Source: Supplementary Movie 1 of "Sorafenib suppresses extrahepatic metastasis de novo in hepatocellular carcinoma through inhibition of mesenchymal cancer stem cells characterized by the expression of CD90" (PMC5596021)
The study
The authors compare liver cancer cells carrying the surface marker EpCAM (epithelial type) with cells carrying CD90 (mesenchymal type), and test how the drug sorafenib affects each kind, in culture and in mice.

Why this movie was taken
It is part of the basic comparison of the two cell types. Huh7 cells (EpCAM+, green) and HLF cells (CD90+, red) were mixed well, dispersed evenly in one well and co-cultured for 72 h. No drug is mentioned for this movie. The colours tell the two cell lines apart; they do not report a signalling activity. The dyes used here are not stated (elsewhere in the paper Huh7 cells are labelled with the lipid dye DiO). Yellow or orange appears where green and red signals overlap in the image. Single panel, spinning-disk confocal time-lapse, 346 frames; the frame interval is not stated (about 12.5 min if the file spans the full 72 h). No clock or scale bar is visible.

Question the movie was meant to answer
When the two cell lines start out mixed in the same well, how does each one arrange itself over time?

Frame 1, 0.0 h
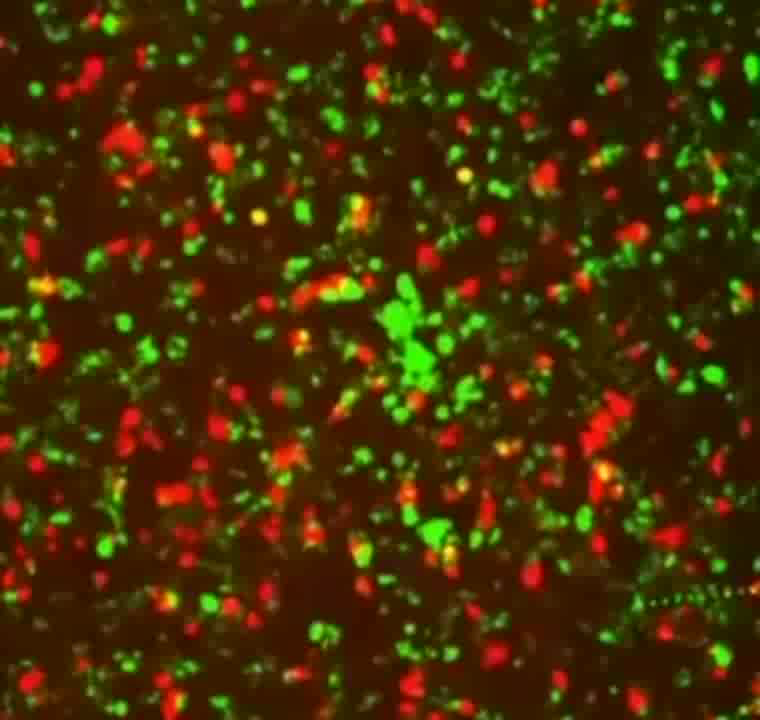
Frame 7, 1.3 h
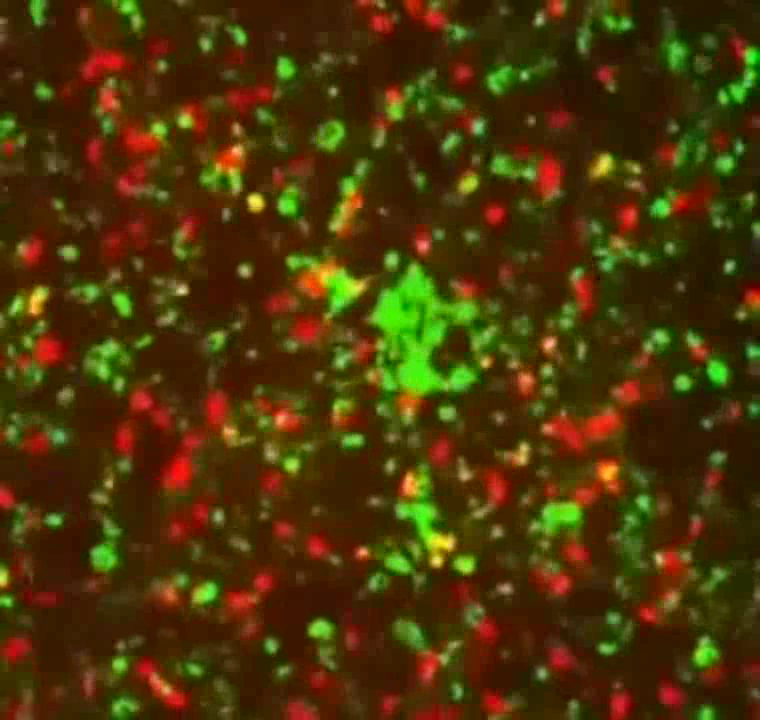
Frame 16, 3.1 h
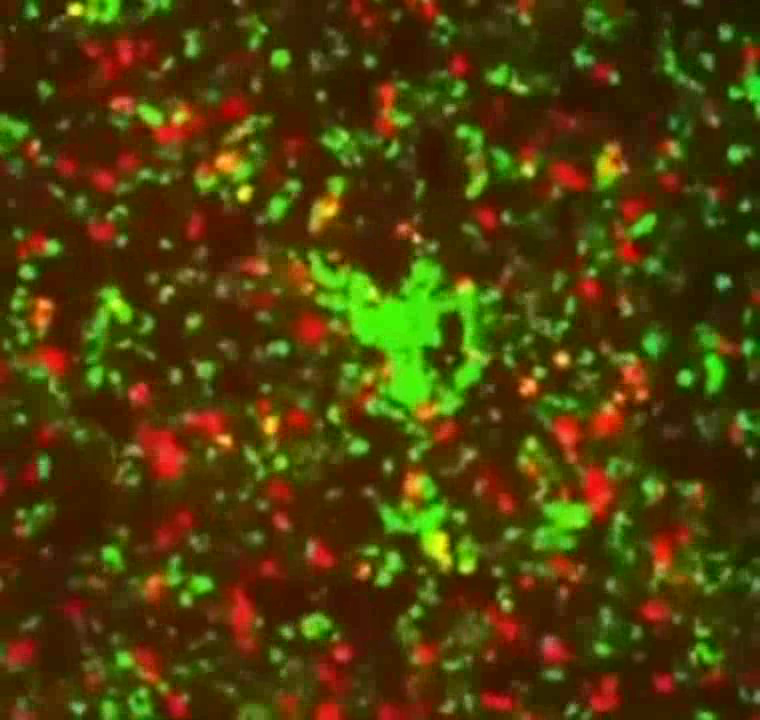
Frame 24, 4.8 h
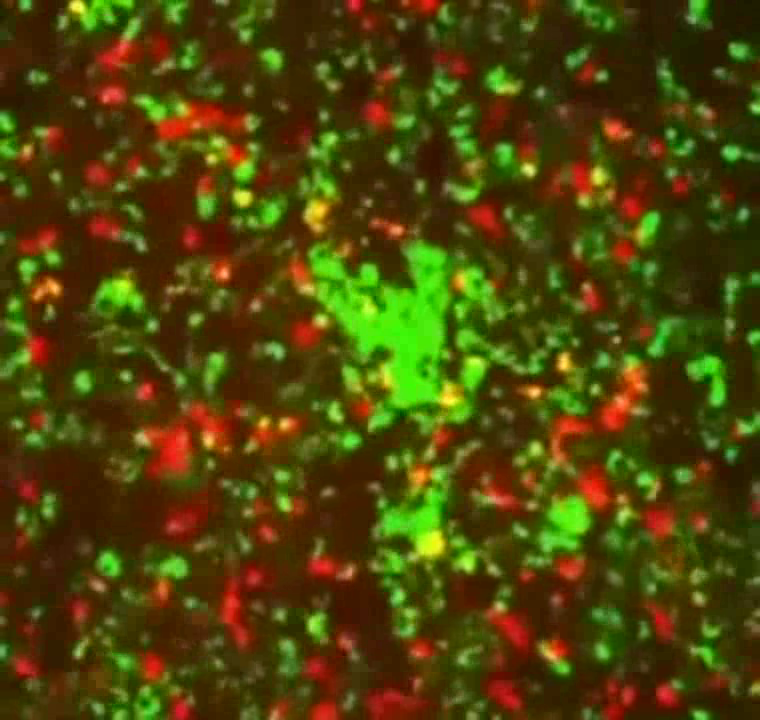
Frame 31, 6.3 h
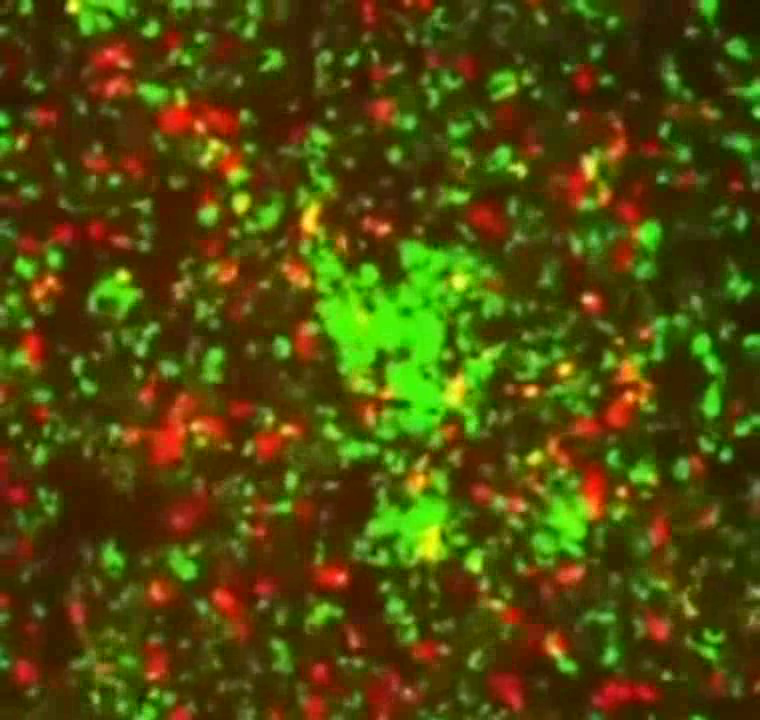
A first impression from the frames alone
Contact between the two lines seems to rise with time, opposite to simple sorting. Seen: small mixed profiles remain common at late times around the island, along the lower clump and among scattered Huh7 cells. The earlier analysis found overlap outside the main island rising from about twice chance to nearly four times chance. Known: differential adhesion alone predicts fewer heterotypic contacts as cells rearrange. Inference: the lines may bind each other (for example through heterotypic cadherins), HLF may crawl over or under Huh7, or labelled material may pass between them. Shared debris, autofluorescence and density clustering could also raise overlap.

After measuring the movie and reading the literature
Rising colour overlap does not show rising contact
In one movie of two mixed liver cancer cell lines, red and green overlap more with time, but video compression makes much of the overlap and no rise in side-by-side contact was found, although a modest rise could have been missed.

Do Huh7 (green) and HLF (red) cells touch more as this one co-culture ages? Raw channels, an HLF-only well and cadherin blocking are what the claim needs, and none exists here.

The first reader's number is reproducible. Outside the main island, the brightest red and green pixels coincide 2.3 times more than chance in frame 1 (3.1 in frame 2) and 5.1 times in the last. The trend depends on method: with fixed thresholds it vanishes, and at 12-30 px it is unclear.

A large part of the overlap is not biology. In the red channel, green cells appear as rings and grain. In the other two movies the Huh7 strip carries DiO and no red label is described, yet red overlaps green 8-9 times chance in 12 of 12 frames. Shifting the red layer so that it is independent of the green, then blurring colour as the file does, still yields 1.7 times chance at the start and 2.3 at the end. So leak gives part of the level and some of the rise.

It probably does not give all of it. After green leak is subtracted, cell-scale overlap still rises, for instance from 1.2 to 2.4, and red peaks lying on green peaks go from 29% to 46% of 110. Simulated leak alone does not rise in this way. Against this, the subtraction leaves 62-92% false coincidence in the green-only strip, and the count of larger yellow bodies is flat, 38 to 40.

Contact should put red and green centres side by side. Among red bodies not on green, the green-neighbour ratio at 6-13 px goes 1.27, 0.73, 0.90, 0.67 over four groups of five frames; at 6-20 px it goes 1.16, 0.84, 0.93, 0.93. Planted randomly placed cells, passed through the same compression, read 0.65-0.94 and 0.77-0.93; 40% touching cells read 1.05-1.35 and 1.00-1.25. A large rise in contact is thus unlikely. A small one could be missed, some late contact is compatible with the data, and values below 1 do not show separation. A ring test also fails to rise.

What remains is red lying on green. Cells planted on top of green reproduce its size, and touching cells do not, but whether it is transferred label or stacked cells is untested. The source reports HLF label in about half of Huh7 at 72 h, read as vesicle capture; DiO and DiD are known to pass between co-cultured cells, and such dyes do not prove vesicle uptake. The finding is ordinary.

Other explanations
A. Rising heterotypic contact or adhesion (about 10%). For: some crops show red bodies beside green clumps late; the late 6-20 px value (0.93) equals that of 20% planted touching, so contact exists or may exist. Against: neither window rises over 4 frame groups, 6-13 px falls from 1.27 to 0.67 and the ring test does not rise. A small rise is not excluded. Cadherins untested.
B. HLF over or under Huh7: one of the two candidates for the residual in the main explanation, not separately ranked. No z data.
C. Compression and thresholding alone (about 20%). For: large false overlap in single-line strips, no rise with fixed thresholds, none at coarse scale, observed/simulated raw ratio flat from frame 4 to the end (2.25 to 2.31). Against: cell-band ratio rises 1.8 to 2.3 from frame 4, unmixed overlap rises, coincidence rises.
D. Optical bleed-through or autofluorescence: inseparable from compression in this file.
E. Density clustering: local 30-60 px shifts do not remove the trend.

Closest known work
Nearest: PMC5596021 (source; passages and all four figures opened): same lines, double colour at 72 h read as vesicle capture. Left over: only a gradual time course of co-location, in one compressed movie. PMC4175751 (opened): DiO and DiD pass between co-cultured cells within hours; other cells. PMC5699187 (opened): lipophilic dye transfer need not track vesicles. PMC6589087 (opened): fibrosarcoma cells segregate from epithelial cells by repulsion, fibroblasts stay interspersed; other cells. PMC3296689 (opened): MCF-7 and fibroblasts form cadherin-23 contacts over 3 days; no such contact rise shown here. PMC12009367 (opened, passages): Huh7 with fibroblasts; no overlap imaging in the passages read. PMC8891276 (abstract only): compression biases microscopy analysis.

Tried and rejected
Earlier reading that late cells separate (touching 0.64, z -2.1): withdrawn, because planted random cells give 0.65-0.94. Earlier sensitivity claim (20% planted touching reads 1.71): too optimistic, since those points were planted without compression and leak subtraction; it is 0.88-1.07 in the full test. Pair correlation with coincident peaks kept (6-12 px dip to 0.35): set aside, leaked peaks inherit green-green spacing. Yellow bodies: 38 to 40 of at least 120 px, yellow area 11,600 to 17,600 px. Island interior as leak calibrator: up to 51% of its green pixels over 240. Chroma-only unmixing not attempted: blue clipped at zero. No repeated frames; jumps at frames 2, 4, 8, 9, 12, so frame 1 alone is a poor baseline.

